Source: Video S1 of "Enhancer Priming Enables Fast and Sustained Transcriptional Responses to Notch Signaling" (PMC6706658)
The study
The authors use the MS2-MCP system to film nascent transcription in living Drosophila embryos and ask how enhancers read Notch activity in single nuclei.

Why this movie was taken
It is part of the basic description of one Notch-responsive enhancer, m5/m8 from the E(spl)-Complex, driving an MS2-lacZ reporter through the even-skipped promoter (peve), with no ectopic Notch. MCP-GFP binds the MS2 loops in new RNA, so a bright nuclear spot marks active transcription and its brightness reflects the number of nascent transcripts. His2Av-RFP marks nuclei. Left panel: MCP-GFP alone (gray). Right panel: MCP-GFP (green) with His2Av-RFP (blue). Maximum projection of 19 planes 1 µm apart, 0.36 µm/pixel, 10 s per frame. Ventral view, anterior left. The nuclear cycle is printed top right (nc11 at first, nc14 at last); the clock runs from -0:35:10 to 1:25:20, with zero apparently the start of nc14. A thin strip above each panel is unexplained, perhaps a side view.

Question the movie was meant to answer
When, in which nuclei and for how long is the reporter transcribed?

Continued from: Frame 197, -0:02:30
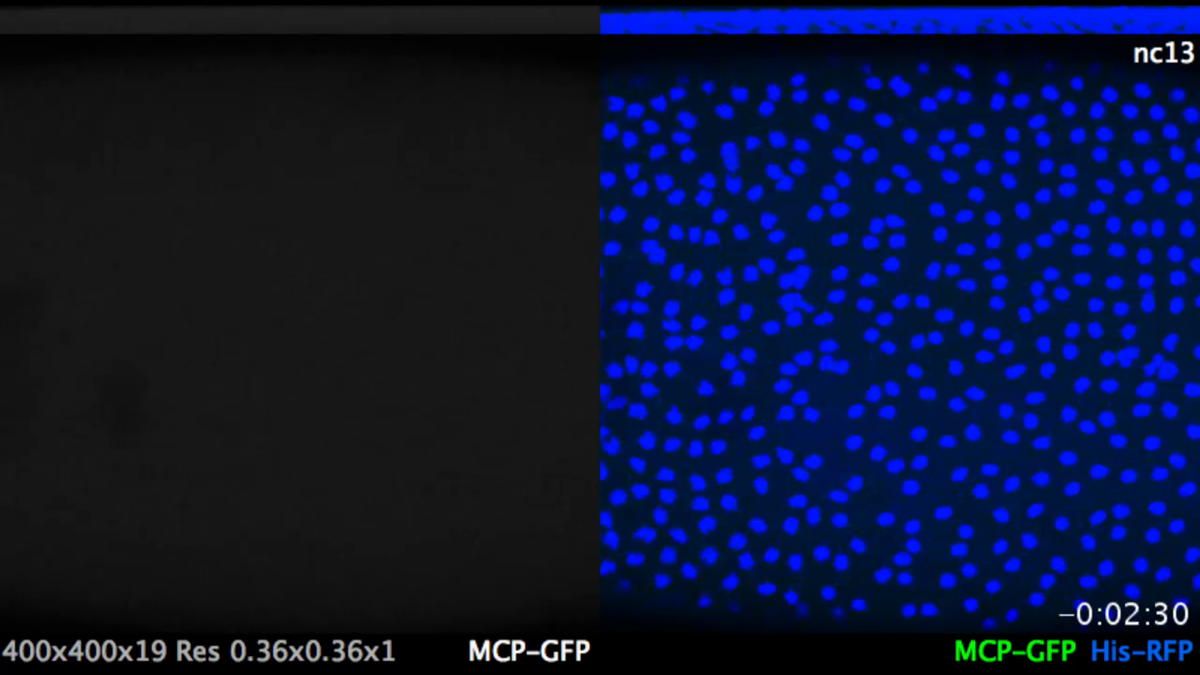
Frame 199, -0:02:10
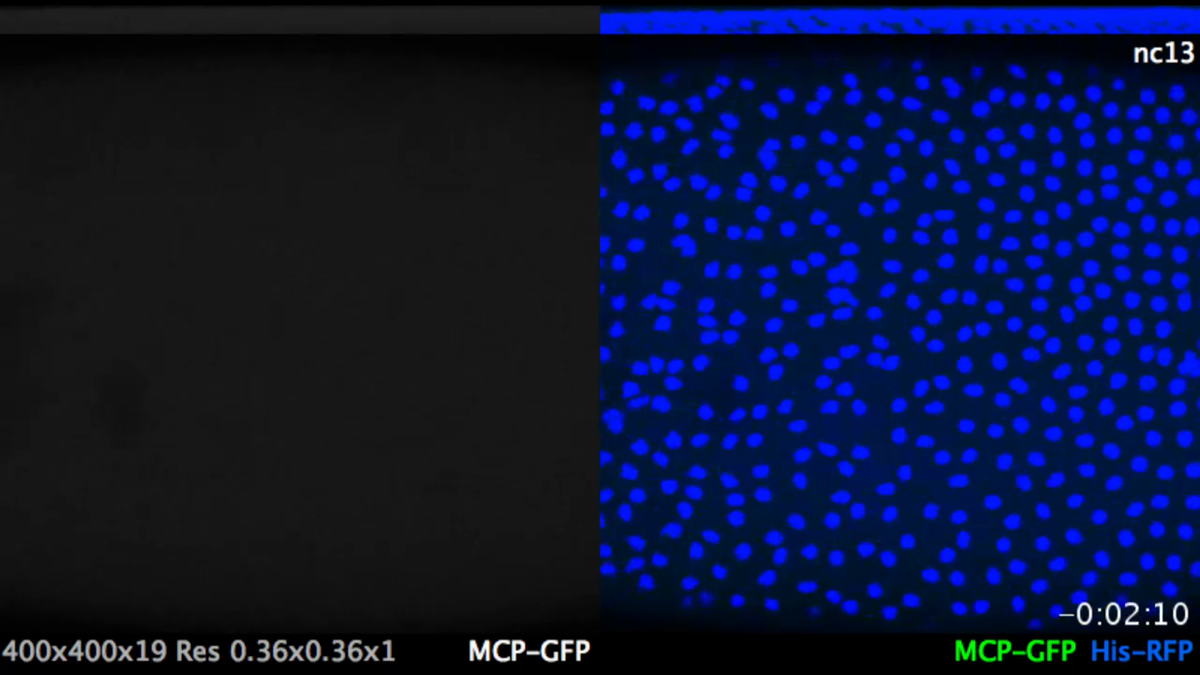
The embryo is still exiting nc13 mitosis, and the surge of its nuclear layer now strains it unevenly along the body axis. Over 20 s, recognisable nuclei near the middle travel about 12 µm toward the posterior, while those nearest the anterior edge of the field move only 5–6 µm. Posterior nuclei appear to have slowed to about 8 µm and are more closely packed, although their regular spacing makes matching less certain. The layer therefore stretches anteriorly and probably compresses posteriorly, no longer moving as a block behind the middle. A push that meets growing resistance from the posterior cortex would produce this, but so could cytoplasmic or yolk flow; the movie labels neither.

Posterior nuclei are rounder and smoother than the still irregular anterior chromatin, so exit keeps the order of the anaphase wave. Joined masses travel with their neighbours, and another enters from the anterior. MCP-GFP shows no spot, so m5/m8 remains silent.

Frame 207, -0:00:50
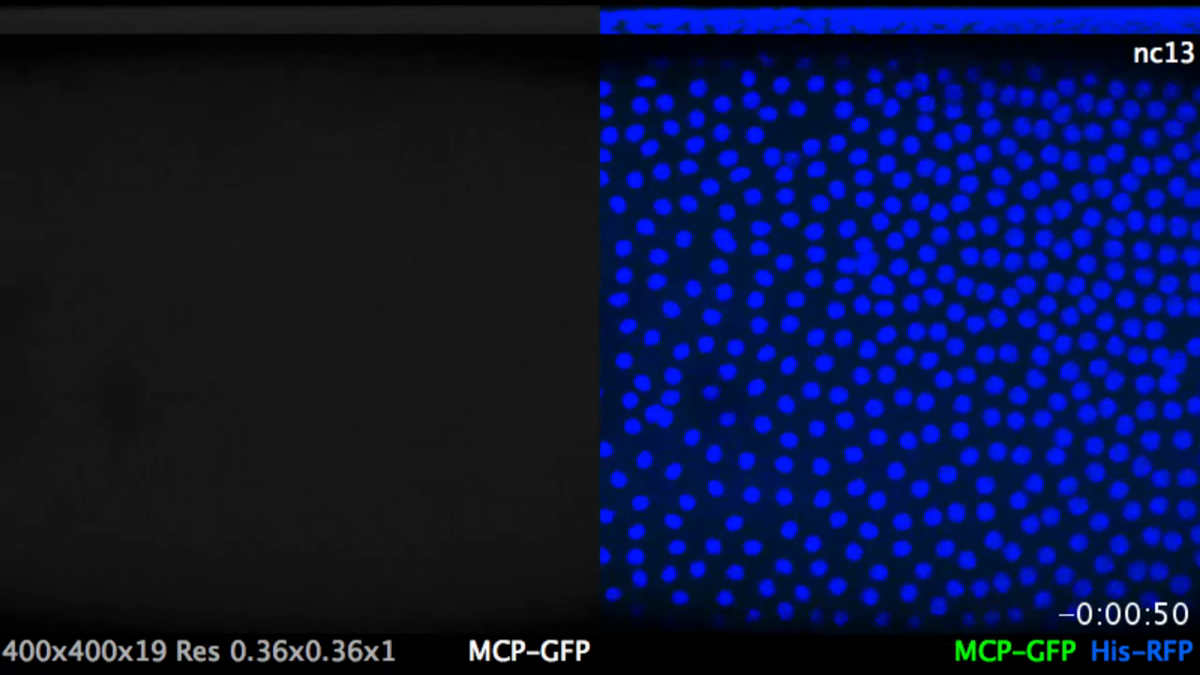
The embryo reverses its nuclear surge and begins the return stroke of the yo-yo while entering nc14 interphase. A cluster of joined nuclei near the middle moves about 12 µm further toward the posterior, slowing until -0:01:30, then returns about 6 µm and is speeding up. A joined mass near the anterior edge drifts on until about -0:01:10 and has returned only about 1 µm. The reversal thus reaches the middle before the anterior, as if the crowded posterior layer were rebounding. Elastic recoil of the cortex is a plausible cause, but returning cytoplasmic or yolk flow could do the same.

Nuclei swell and round up, now in the anterior too, probably as envelopes re-form and chromatin decondenses. Beside one formerly joined pair, a nucleus shrinks and dims progressively, probably sinking as fallout, while other fused masses remain at the surface. m5/m8 is still silent, with no MCP-GFP spot, unsurprising so soon after mitosis.

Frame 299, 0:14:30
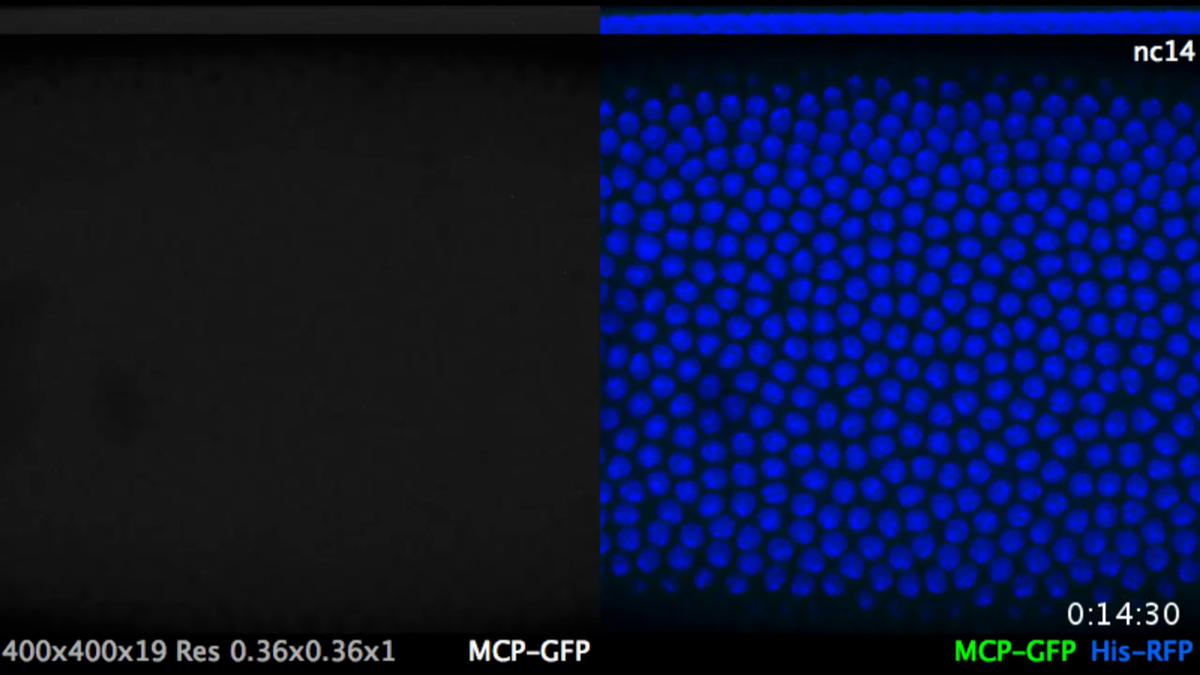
The embryo completes the yo-yo and settles into a long nc14 interphase with m5/m8 almost entirely silent. By 0:01:30 the nuclei are swollen and rounded, and their anterior–posterior crowding has largely evened out; by about 0:06:50 they form a regular array that barely moves, probably because the cortical cytoskeleton has recovered. From about 0:09:30 their His2Av-RFP signal becomes patchy with bright foci, perhaps heterochromatin gathering into chromocenters, as known in nc14.

The fused cluster near the middle shrinks after 0:04:10 and leaves a gap by 0:09:30, supporting fallout, while one oversized nucleus persists. The dimming nucleus I called fallout at -0:00:50 lies in a fixed patch where MCP-GFP is also dim, so shading could explain it.

A few faint MCP-GFP dots at 0:01:30–0:04:10 soon vanish, far fewer than in nc13. Mitotic condensation can no longer explain this silence; more likely effective Notch input is still missing, although early activators may also have become limiting.

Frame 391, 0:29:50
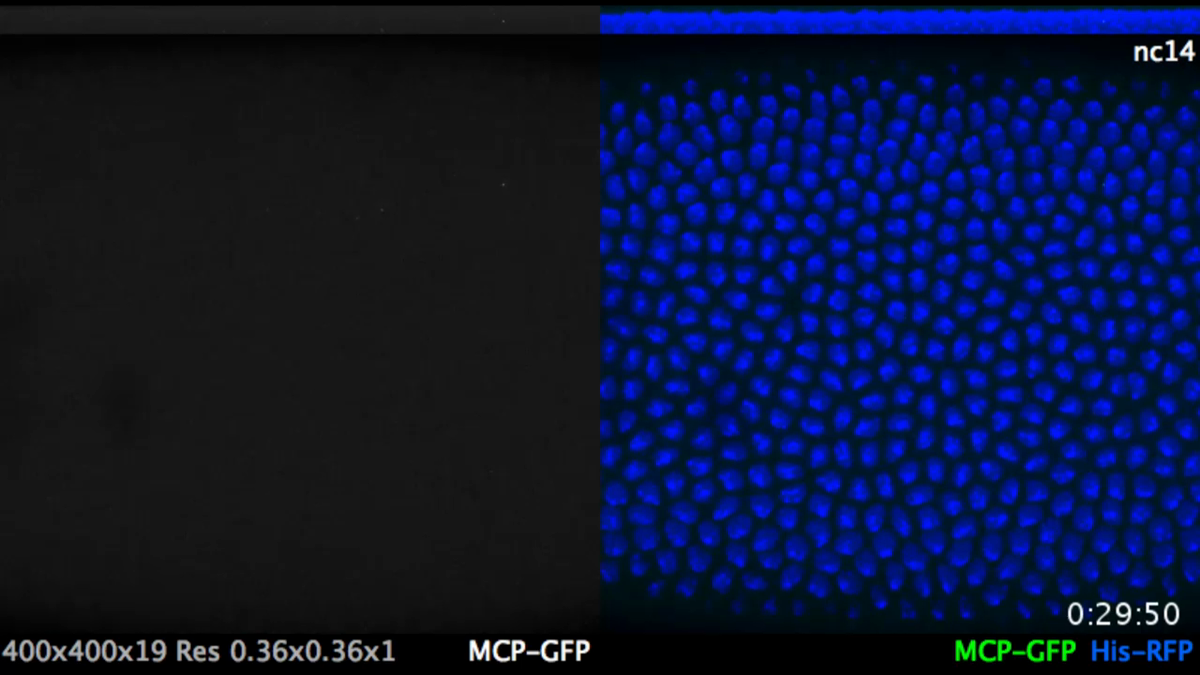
The embryo is probably cellularizing, its nuclei lengthening along the apical–basal axis as membranes grow down between them. Nuclei facing the objective hold their positions but narrow steadily from broad discs to smaller, angular profiles, clearly by about 0:22:10. Toward the lateral edges, where the surface tilts away, many instead look elongated across the body axis, as columnar nuclei seen obliquely would. Simple shrinkage would not readily explain both views. In other work, this elongation depends on microtubules and the lamina protein Kugelkern; membranes are unlabelled here. His2Av-RFP foci also sharpen and often sit off-centre, consistent with chromocenters moving apically.

m5/m8 stays essentially silent until about 0:27:30, when a faint MCP-GFP dot appears. By 0:29:50 about three are detectable, all on one side of the field and loosely aligned along the body axis. They could be the first Notch-driven mesectoderm activity, but so few dim dots could also be sporadic firing or aggregates; persistence and a matching row on the other side would discriminate.

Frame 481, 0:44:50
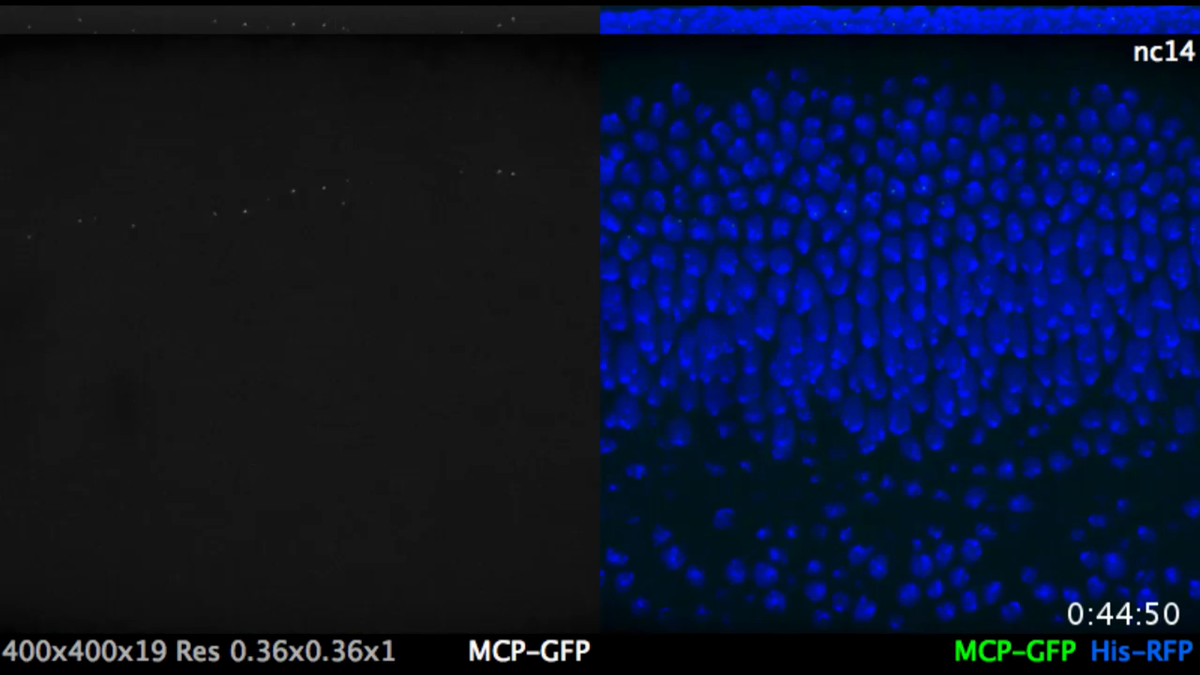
The embryo begins gastrulation, and m5/m8 comes on in a row of nuclei. The first few dots each last only 1 to 4 minutes and are out by about 0:32, and one to three nuclei fire at a time until about 0:37. From about 0:37:30 MCP-GFP spots accumulate, and now about a dozen form a narrow, gapped line along the body axis, several of them held for minutes. The earlier dots lay along this line, favouring a first, unsteady Notch response over random firing. The row probably marks mesectoderm responding to mesodermal Delta; gaps suggest nuclei cross threshold or fire at different times.

On one side of this row, nuclei begin leaving the imaged depth by 0:42:10; by 0:44:50 a sparse band remains, probably the forming ventral furrow. In other work, actomyosin constricts mesoderm apices and nuclei move basally. Between band and row, nuclei have elongated across the body axis, many with bright His2Av-RFP foci at their furrow-facing ends. If those foci are apical, cells are tilting or stretching toward the furrow; beyond the row, nuclei stay rounder.

The row is roughly half a mesoderm width from the band, so its partner probably lies outside the field: the missing matching row no longer argues against mesectoderm.

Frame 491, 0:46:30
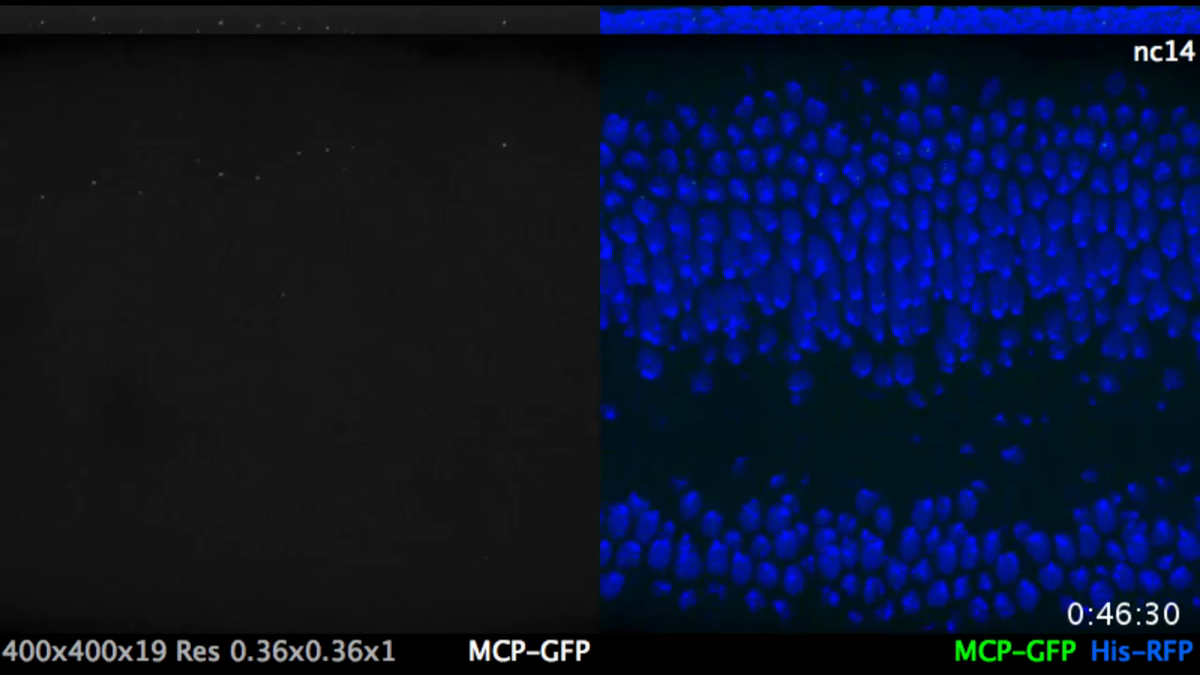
The embryo deepens its ventral furrow as mesoderm nuclei drop out of the imaged depth. The remaining band shrinks to small bright His2Av-RFP tips and is almost empty by 0:46:30. Tips vanishing last suggests nuclei sinking basally with their focus-bearing ends uppermost, consistent with apical foci. Apical constriction is the likely driver, though myosin is unlabelled.

Both flanks also shift toward the row's side: nuclei bordering the furrow by roughly 12–14 µm, the row by about 6–9 µm. More nuclei of the opposite flank enter, fuller and denser. One flank moves away from the furrow, so closure alone cannot explain this; the embryo is probably rolling within its vitelline membrane, perhaps under uneven furrowing forces.

The m5/m8 row is carried along with most MCP-GFP spots still traceable, so individual nuclei transcribe for at least 100 s. One of a close posterior pair is no longer clear. A faint dot among elongated mesoderm-side nuclei persists from about 0:45:30, perhaps sporadic firing. No partner row has entered view.

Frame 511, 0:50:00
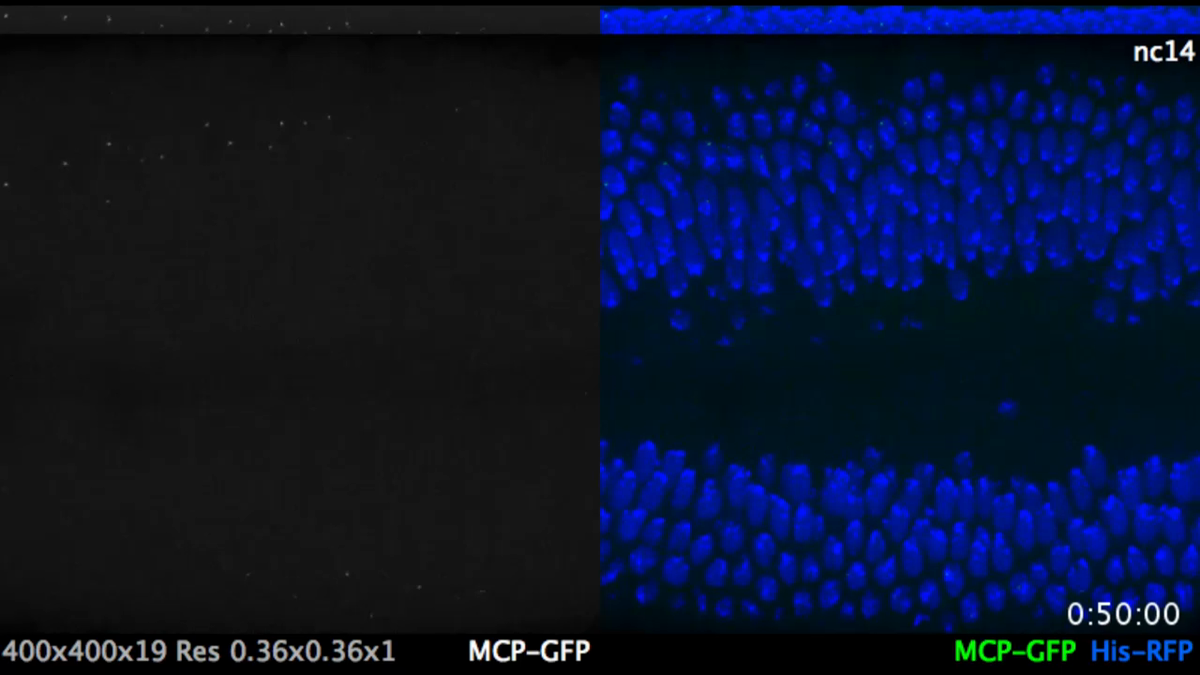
The embryo now shows m5/m8 activity on both flanks of its furrow, which strongly supports mesectoderm identity. Five or six faint MCP-GFP spots form a loose line on the opposite flank, first detectable from about 0:47:30. The two rows lie about 105 µm apart, roughly equidistant from the nucleus-free band, as expected if each borders the mesoderm and receives Delta from it. Rolling probably carried this partner row into view, so its true onset is unknown.

The roll continues but slows: a nucleus remaining in the furrow moves about 11 µm toward the first row's side, nearly half of that in the first minute. Opposite-flank nuclei also show elongated profiles with furrow-facing bright tips. The band stays nearly empty, consistent with mesoderm nuclei remaining deep.

The first row keeps about a dozen spots, mostly anterior, while the bright posterior one dims, perhaps from lower transcription or its nucleus tilting out of depth. The earlier mesoderm-side dot is gone, consistent with sporadic firing.

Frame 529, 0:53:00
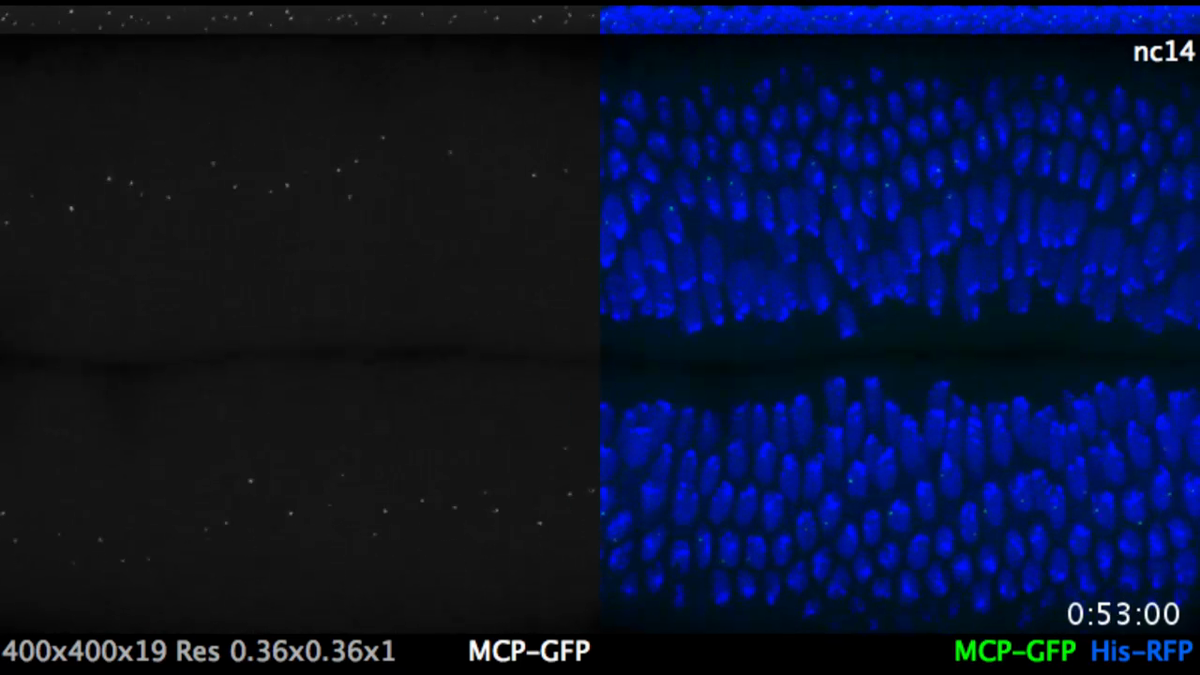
The embryo starts to close its ventral furrow, drawing both flanks inward while m5/m8 activity fills in along both rows and begins to strengthen. The last nucleus visible in the furrow sinks away by 0:51:00. Closure is clear from about 0:51:40 and narrows the nucleus-free band from roughly 40 to 20 µm. The first row, previously carried away from the furrow, now returns about 10 µm, while the opposite flank advances about 16 µm. Invagination therefore now dominates, with perhaps some residual roll. A thin MCP-GFP-poor seam spreads along the midline, probably the cleft where the infolding surfaces meet. Elongated nuclei still lie between each row and the seam, presumably mesoderm yet to go in.

The rows converge to about 80 µm apart, each roughly 40 µm from the seam, which strengthens their mesectoderm identity. The first row grows from about 14 to 19 spots, gaining some posteriorly, and the partner row from six to about twenty. Nuclei entering better view probably add to this count, but gaps filling within the first row suggest genuine recruitment too. Spots that were already on, steady until about 0:51:30, also brighten once closure begins, so more polymerases are probably loading per gene.

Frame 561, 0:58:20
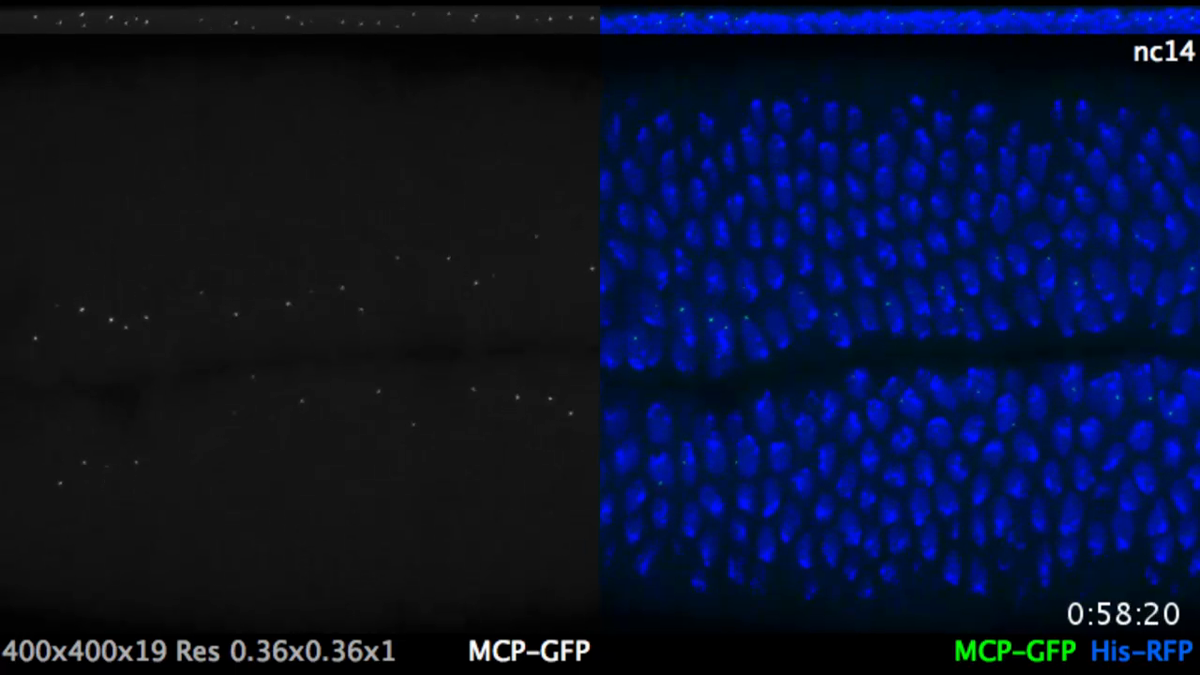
The embryo pulls most of its remaining mesoderm through the ventral cleft, bringing the two m5/m8 rows close to the midline while their transcription strengthens. Spots traceable since before closure are about 1.7 times brighter by 0:54:30 than at 0:51:30 and stay so, with little change in surrounding MCP-GFP or His2Av-RFP signal, so better viewing depth is unlikely to explain it. In other work this enhancer nearly doubles its output about 50 minutes into nc14, in step with mesoderm invagination, even when driven by supplied NICD [PMC9183233]. That suggests a mechanical effect downstream of the receptor, which this movie cannot test.

The rows converge from about 80 µm apart to roughly 40 µm by 0:55:40, then slow, ending about 22–35 µm apart. The elongated nuclei between rows and seam mostly disappear, supporting their identity as late-invaginating mesoderm. Closure is uneven: the partner row nearly reaches the seam in the middle and posterior, while about one rank of nuclei still separates much of the first row from it.

The first row keeps about 18 MCP-GFP spots, most traceable throughout, favouring maintained Notch input. The partner row falls from about twenty to about a dozen, with an anterior gap. Individual nuclei may have switched off, or tilted below the imaged depth near the cleft.

